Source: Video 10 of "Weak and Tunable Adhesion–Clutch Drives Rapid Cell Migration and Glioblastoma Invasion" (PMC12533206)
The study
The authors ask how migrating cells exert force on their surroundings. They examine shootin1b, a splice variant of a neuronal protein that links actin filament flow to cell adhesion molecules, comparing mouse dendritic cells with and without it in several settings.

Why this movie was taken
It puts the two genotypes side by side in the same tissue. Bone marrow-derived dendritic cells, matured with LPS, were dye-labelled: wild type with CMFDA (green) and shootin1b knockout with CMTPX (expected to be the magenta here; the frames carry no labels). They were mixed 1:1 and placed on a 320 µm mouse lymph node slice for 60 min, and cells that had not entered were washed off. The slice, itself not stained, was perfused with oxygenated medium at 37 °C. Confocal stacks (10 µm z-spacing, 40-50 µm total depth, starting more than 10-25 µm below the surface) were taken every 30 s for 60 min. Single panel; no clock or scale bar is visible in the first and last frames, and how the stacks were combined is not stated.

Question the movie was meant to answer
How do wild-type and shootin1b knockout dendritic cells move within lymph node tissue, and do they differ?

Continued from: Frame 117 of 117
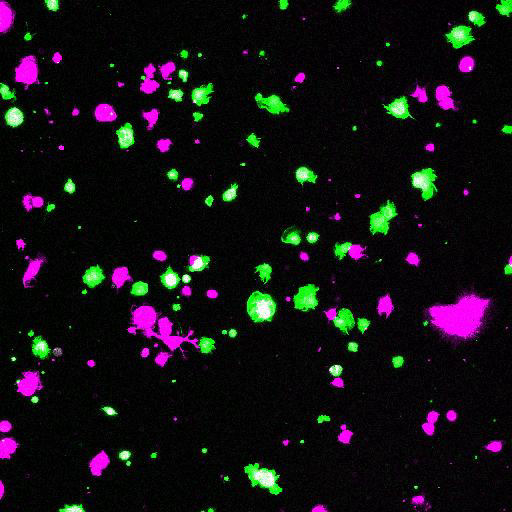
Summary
Mature dendritic cells move through lymph node tissue by protruding at one end, holding the tissue and contracting the rest of the cell. Shootin1b is proposed to link inward-flowing actin to adhesion molecules; the movie shows cell shape and displacement, not that linkage. From the start, both genotypes reshaped. By 7.5 min, stretched cells of both released one end. Between about 11 and 13 min the large central knockout withdrew its front and moved onto its tail, then by 15.5 min pulled itself onto a new forward lobe, mostly in one 30 s jump. A leaf-shaped wild-type cell moved steadily at 15.5–19 min; a lower-left knockout did so at 29.5–33 min. Near 36 min a knockout tether shortened as cells below it moved, probably by recoil plus contraction. A wild-type dumbbell stayed divided from about 28 min, then gathered into one body by 46.5 min. Throughout, a large knockout kept its body in place while its visible margin grew and shrank, partly through shifts in imaged depth, and several rounded cells of both genotypes barely shifted. Many contacts broke again, though some lasted, and travel continued to 58 min.

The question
The movie answers partly. Both genotypes protrude, contract, turn and travel in the same tissue, so shootin1b is not indispensable for movement here. Frames 32–39 show a wild-type run; frames 60–67 and 86–94 show knockout runs. Conspicuous runners are not a fair sample, but automatic two-dimensional tracks of the larger bodies (about 50–65 per genotype) give a rough comparison. Over 10 min, knockouts moved on average 17–26% less than wild type, depending on the size cut-off, with chance not firmly excluded (p about 0.24 to 0.05). Knockouts also stayed nearly still in more 10-min windows (37–45% against 28–29%). Over 2 min the gap was only 7–15%. Because knockout bodies are smaller here, travel in body widths differs less: about 0.6–0.7 in both. Such tracks would usually reveal a 40% slowing but often miss a 20% one, so a modest loss of net travel without shootin1b is possible but not shown. Dye is tied to genotype, cells change depth, fast cells are lost more easily, and fragments may be mistaken for cells. Tracking every intact cell in 3D, with dyes swapped and several slices, would be needed.

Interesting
1. The central knockout reversed onto its tail (frames 16–27), and the wild-type dumbbell stayed undecided for over 15 min. Rear holds may set direction as much as fronts do. The shapes are clear, but adhesion versus entanglement is uncertain. Inhibiting myosin, blocking integrins and labelling the stromal fibres would separate these, and hold lifetimes could be compared between genotypes.

2. A small CMFDA body sat where the central knockout's tail was held. After the knockout reached it, the body kept beside that same cell through its whole detour, from about frame 31 to 109, including the sudden tether jump, and then was left behind. It could be a towed fragment, debris in an early engulfment, or a small cell. Co-movement is sure, attachment likely but not shown. Finer z-sampling with membrane and death markers would test this.

3. Cells of both genotypes formed arches and loops around unstained space (wild type in frame 55), often collapsing soon after. They may be fronts probing around lymphocytes, or ruffles. The arches are clear; their cause is a guess. Labelled lymphocytes and a live actin reporter would show whether each loop surrounds a cell.

